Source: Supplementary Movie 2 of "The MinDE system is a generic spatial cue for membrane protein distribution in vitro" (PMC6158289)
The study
The authors rebuild the E. coli MinDE system without cells, from purified MinD (a membrane-binding ATPase), MinE (which stimulates it) and ATP on flat supported lipid bilayers, where MinDE is already known to form travelling surface waves. They ask whether MinDE has any effect on other membrane proteins.

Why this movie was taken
It compares mCherry proteins carrying different membrane-targeting sequences (MTS, amphipathic helices). Six columns, left to right: His-mCh (control without an MTS), MTS(1xMreB)-mCh, mCh-MTS(FtsA), MTS(FtsY)-mCh, mCh-MTS(BsD, from B. subtilis MinD) and MTS(2xMreB)-mCh. Top row, green: EGFP-MinD. Bottom row, magenta: the mCherry protein in the same field. Cartoons above are schematics. Each sample has 1 µM MinD (30% EGFP-labelled), 1 µM MinE and 1 µM mCherry protein. Confocal time-lapse, about 4 s between frames, clock 0 to 295 s. mCherry brightness is not comparable between columns. Scale bars 50 µm.

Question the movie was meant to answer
How is each mCherry protein distributed on the membrane over time when MinDE is present, and does this differ between constructs?

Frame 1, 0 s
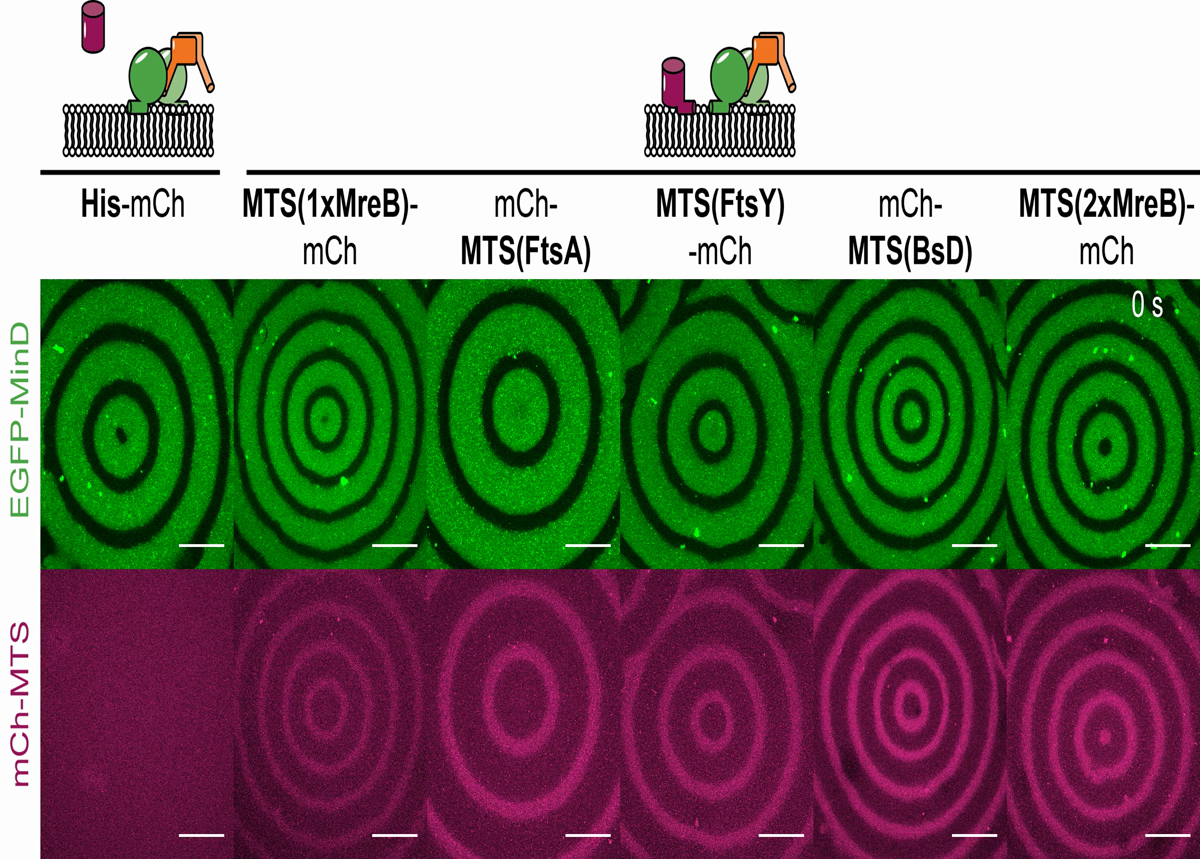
MinD and MinE are running a self-organising reaction on the bilayer. From other work, ATP-bound MinD dimerises, inserts its amphipathic helices into the lipid and recruits more MinD. MinE is then recruited, builds up toward the rear of each wave and triggers ATP hydrolysis, so MinD detaches, exchanges nucleotide in solution and rebinds. ATP thus sustains repeated cycles of attachment and release, which appear as travelling waves. The mCherry proteins are passengers with no known role in this cycle, and five of them carry a helix that lets them bind the same membrane. The test is whether the MinD cycle rearranges them.

At 0 s the waves are already established: in all six samples MinD forms concentric target patterns, with broad MinD-rich bands separated by narrow MinD-poor troughs. All five MTS proteins already show the inverse pattern, enriched where MinD is sparse and depleted beneath its bands, with contrast that looks strongest for BsD and weak for 1xMreB. His-mCh is nearly uniform, so patterning appears to require membrane binding, and bleed-through from EGFP would have produced matching rather than opposite rings. Probably dense MinDE limits the membrane available to other proteins, though a single frame cannot show whether they detach or are displaced sideways, or which way the waves travel.

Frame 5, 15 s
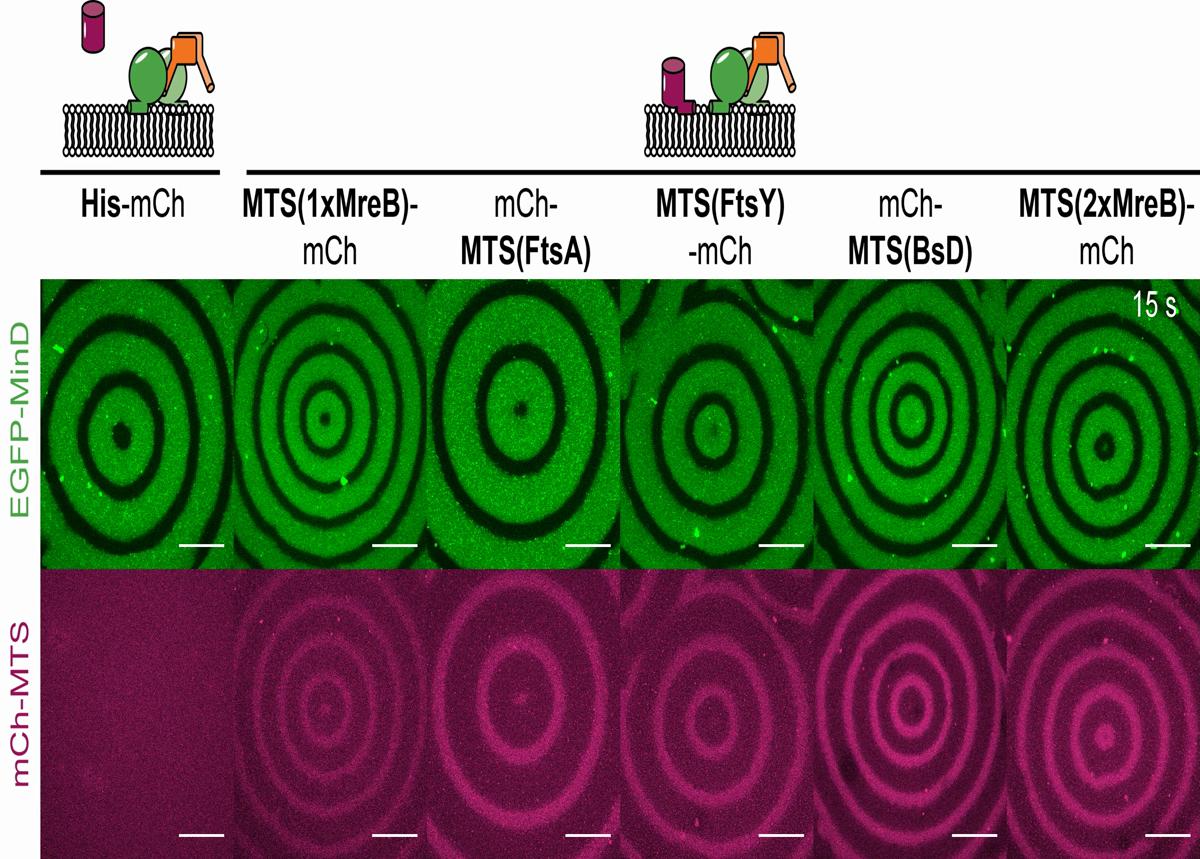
The MinD waves travel outward from each target centre. Every trough has widened in radius, by roughly half a micrometre per second in the FtsA sample. This means the outer edge of each MinD band is its advancing front, where MinD binds, and its inner edge is the rear, where MinE-stimulated hydrolysis probably releases it.

The centres act as pacemakers. In the FtsA sample, MinD starts to thin at the centre by about 7 s and leaves a clear gap by 15 s, where a faint spot of mCh-MTS(FtsA) now appears. In the 2xMreB sample the central mCherry patch grows as its MinD gap opens. Conversely, in the BsD sample the central MinD disc expands and the surrounding mCherry ring moves outward with the trough.

The new FtsA spot lies far inside the nearest mCherry ring, so it probably fills by rebinding from solution or from protein left nearby, rather than by diffusion from that ring. His-mCh stays uniform although its central MinD gap widens too.

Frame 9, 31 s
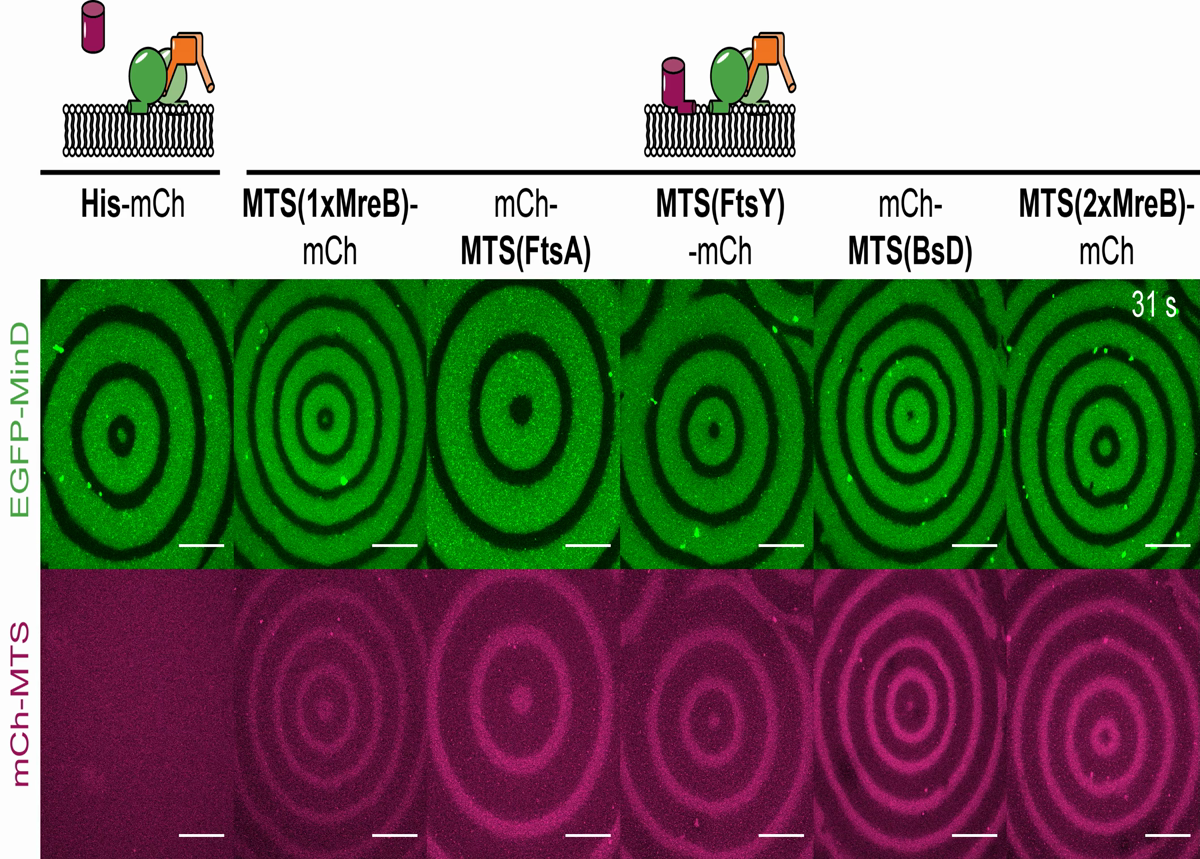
The pacemaker centres now complete the step that launches a new wave: MinD rebinds inside the gap it has just vacated. In the 2xMreB sample a MinD spot fills the middle of the central gap from about 16 to 20 s, turning the gap into a ring-shaped trough, and the mCherry patch hollows into a ring with a dim core. The same protein thus gathers where MinD leaves and is depleted again where it returns, within about 15 s. MinD also forms a small core in the His centre and starts to reappear in the 1xMreB centre, probably once local MinE has fallen and ATP-loaded MinD can accumulate.

The other centres are at an earlier phase. The FtsA gap keeps widening without MinD return, and its mCherry spot grows with it; the FtsY centre opens and gains a faint mCherry spot. BsD MinD has just left a gap several micrometres wide, in which a faint mCherry spot is appearing. These offsets need not reflect the helices, since each pacemaker has its own phase. His-mCh stays uniform throughout. Detachment and sideways displacement remain unresolved.

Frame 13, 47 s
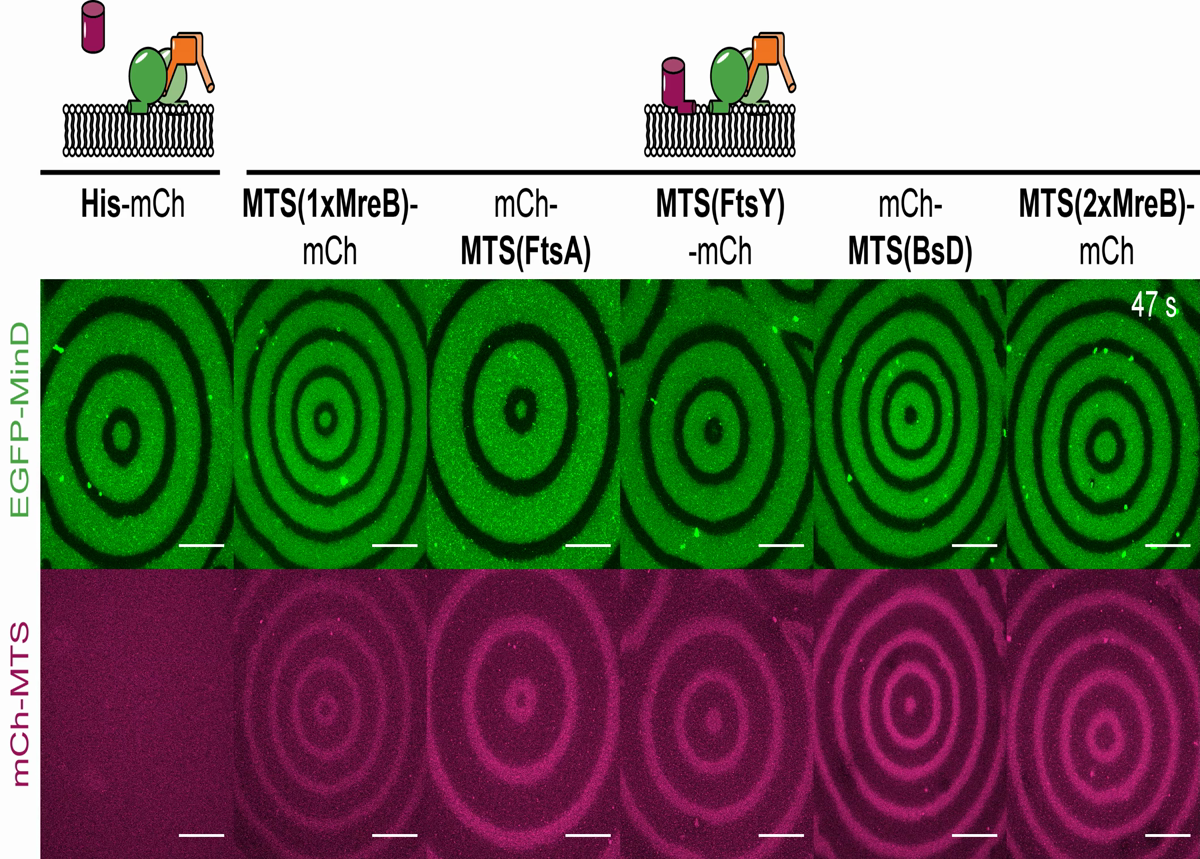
The FtsA and BsD pacemakers now go through the same steps as the 2xMreB centre, so all these helices respond to the local phase of the MinD cycle. In the FtsA sample MinD rebinds in the middle of its gap from about 40 s, a little over 30 s after the gap opened, and by 47 s the solid mCherry spot has hollowed into a ring. Clearing trails MinD's return by only about one frame, and the earlier gathering trailed MinD's loss by a similar delay. The mCherry protein thus follows MinD in both directions within a few seconds, and that order fits MinD driving the change, although a delay this short could partly reflect when each channel is recorded. In the BsD sample the central gap in MinD widens and mCherry gathers in it.

The FtsY gap and its mCherry spot keep growing, with at most a first hint of MinD return. In the 2xMreB sample the MinD core expands outward, carrying the mCherry ring with it. His-mCh stays uniform around an equally growing MinD core.

The cleared FtsA core is only several micrometres across and borders open trough, so either detachment or a short sideways shift could empty it.

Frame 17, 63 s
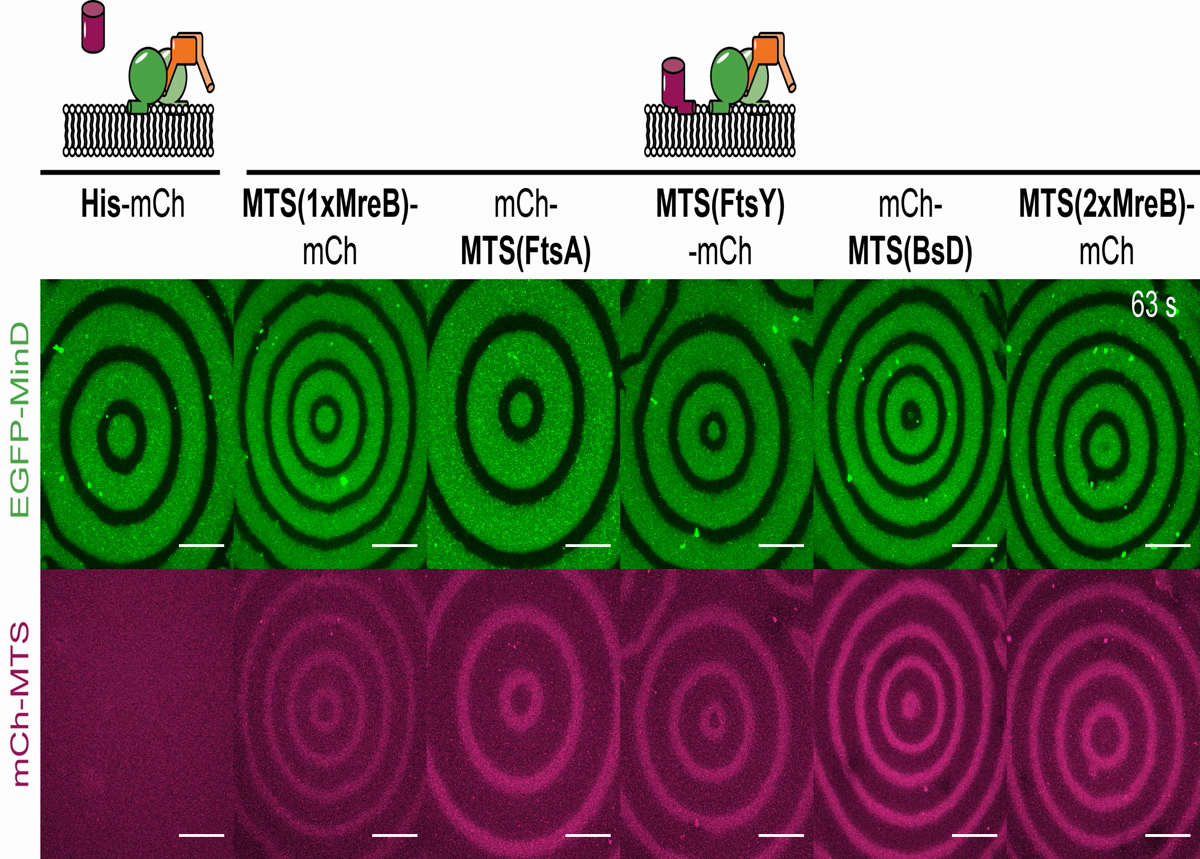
The FtsY pacemaker now launches its next wave, completing the step already seen for FtsA and 2xMreB. MinD rebinds inside the FtsY gap from about 51 s and forms a distinct core by 55 to 59 s, while the solid mCherry spot hollows into a ring. Loss of mCherry again follows MinD's arrival, so a third helix, from an unrelated protein, behaves the same way. This favours a general effect of dense membrane-bound MinD over recognition of one particular helix.

The BsD centre is a step behind. Its gap widens and its mCherry patch enlarges and stays solid, although a faint MinD signal is starting to return in the middle. In the FtsA sample the MinD core expands to roughly 25 µm across, and the mCherry ring widens with it. Here the front could be pushing protein ahead of it, or protein could be detaching behind and binding ahead. His-mCh remains uniform as its MinD core grows.

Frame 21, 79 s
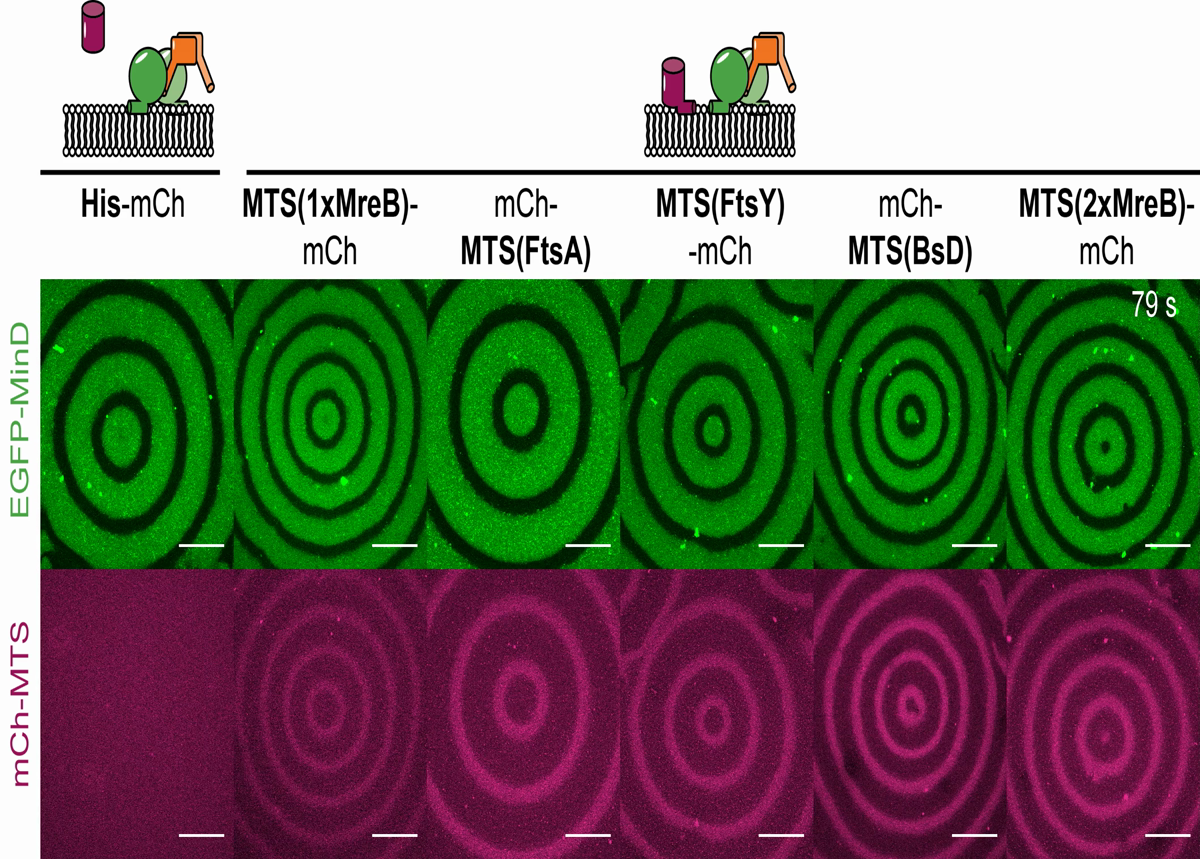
The 2xMreB pacemaker begins another MinD release. MinD thins and then clears from the middle of its expanded core, leaving a distinct gap by 75 to 79 s, and a small, faint mCherry spot appears there. This membrane gathered mCherry by 15 s, lost it by 31 s when MinD returned, and now regains it after dense MinD has covered it for about 50 s, so the depletion is reversible and repeats with MinD. The new spot is separated from its surrounding ring by MinD-rich membrane, which again suggests local rebinding.

The BsD centre completes the step it was approaching: MinD forms a small core in the gap from about 67 s, and the solid mCherry patch hollows into an uneven ring. A fixed MinD-bright speck beside this core stays lit while the gap surrounds it, and mCherry is locally low there, so the unevenness probably reflects a spot on the membrane that holds MinD. In the FtsA and FtsY samples the MinD cores grow and the mCherry rings widen without obvious dimming, so these longer rings probably gain protein from solution or from nearby membrane. The FtsA core widens from about 25 to nearly 40 µm. His-mCh remains uniform.

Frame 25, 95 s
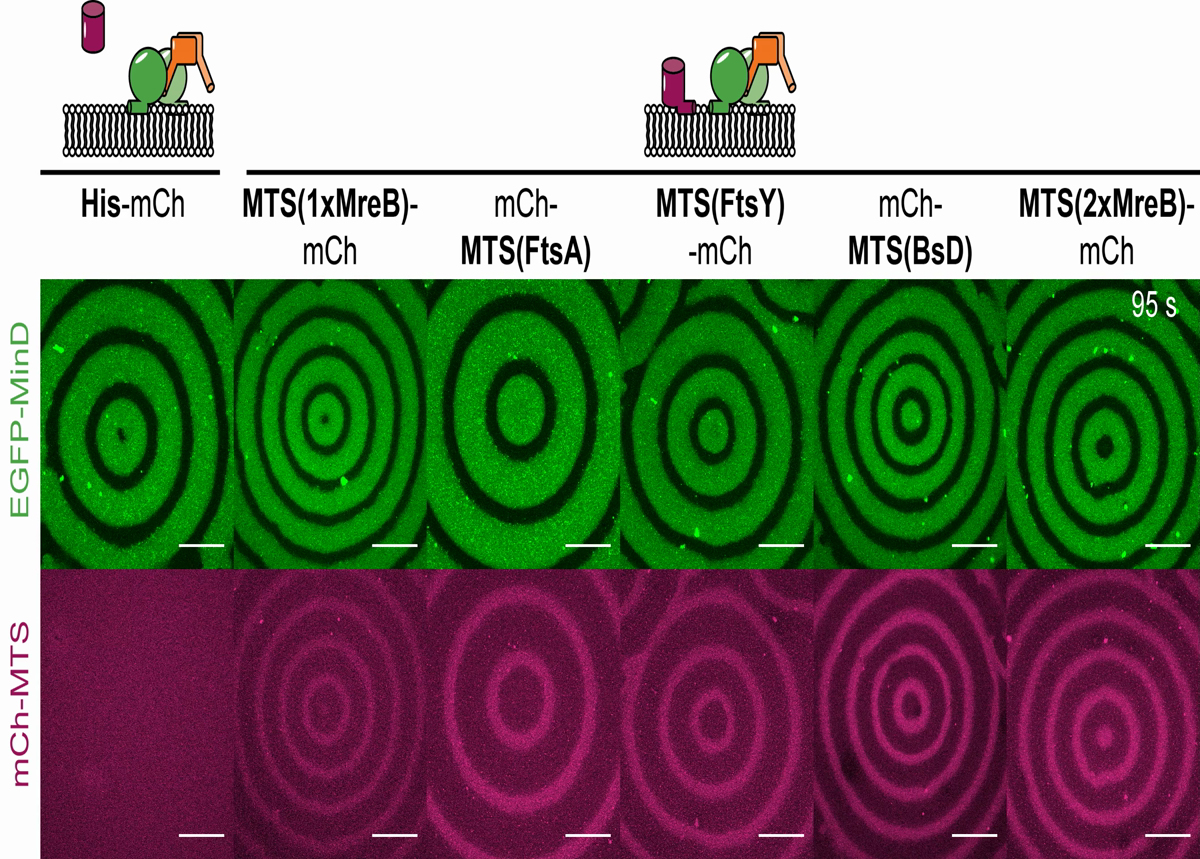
The His and 1xMreB pacemakers now reach the release step: MinD clears from the middle of each core, leaving small central gaps by 91 to 95 s. His-mCh shows no accumulation in its new gap, so losing MinD does not by itself raise the mCherry signal. 1xMreB has at most a trace of signal in its gap, which is still tiny, and a single MreB helix probably binds weakly.

The 2xMreB centre is further along. Its gap widens to nearly 20 µm and the mCherry spot grows and brightens with it, still separated from the outer ring by MinD-rich membrane, again favouring local rebinding.

The FtsA, FtsY and BsD cores are still expanding, and their mCherry rings widen with the troughs. FtsA has kept MinD over its centre for more than 50 s without reopening, already as long as the 2xMreB centre stayed covered. The His centre was slower still than 2xMreB, covered for over 60 s, so a long covered phase does not require a membrane-bound passenger; mCherry simply follows each sample's own MinD rhythm.

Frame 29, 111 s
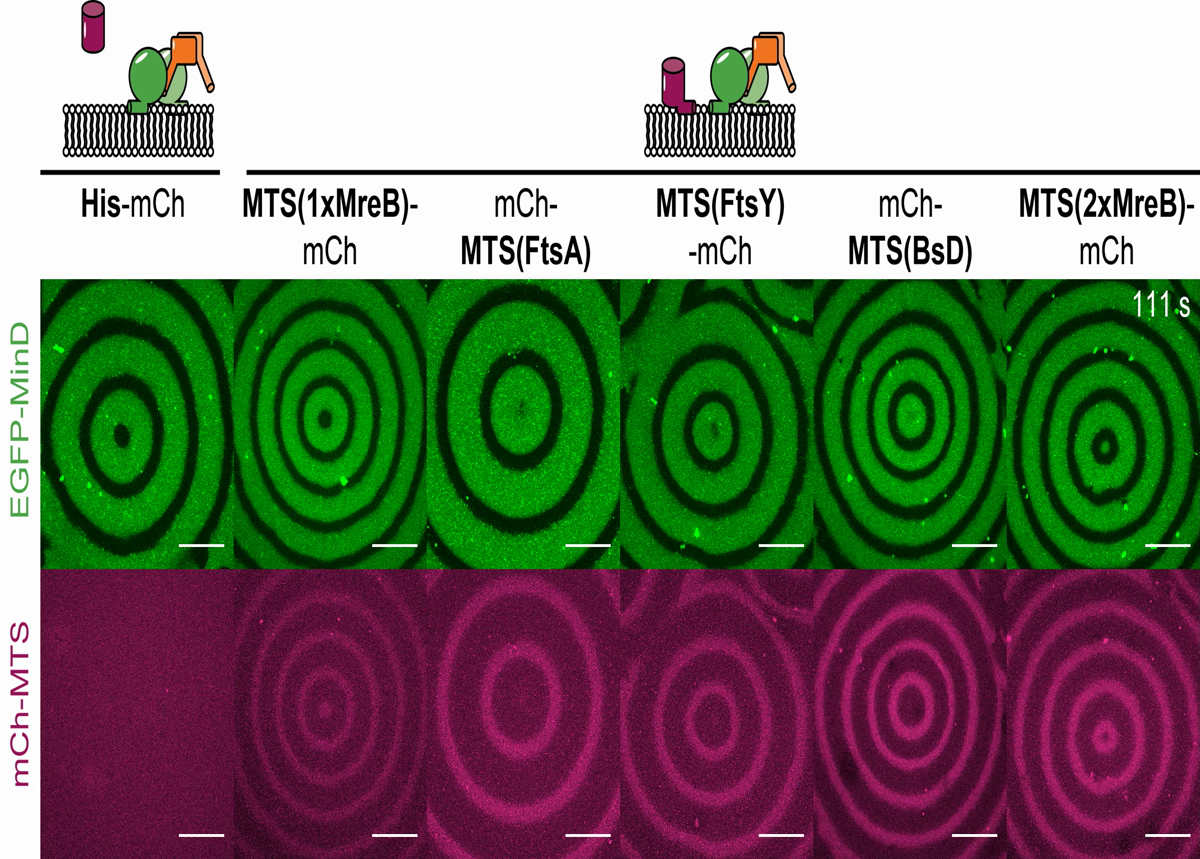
The 2xMreB pacemaker launches its next wave. MinD returns to the middle of its gap at about 104 to 108 s, and the mCherry spot hollows into a small ring with a dim core. MinD's previous return here was near 18 s, so the cycle lasts close to 87 s. That makes two rounds of accumulation and clearing on the same membrane, each timed to MinD.

The 1xMreB gap widens and now holds a faint but distinct mCherry spot, so even this probably weak binder occupies membrane that MinD vacates. The wider His gap still gains no mCherry, which supports the need for a membrane-binding helix.

FtsY and then FtsA enter the release phase. MinD thins in the middle of their expanded cores from about 103 and 107 s, giving FtsA a cycle of 100 to 105 s. Neither shows clear mCherry return yet, as MinD loss is only beginning. The BsD core just keeps expanding, and its mCherry ring widens with the trough.

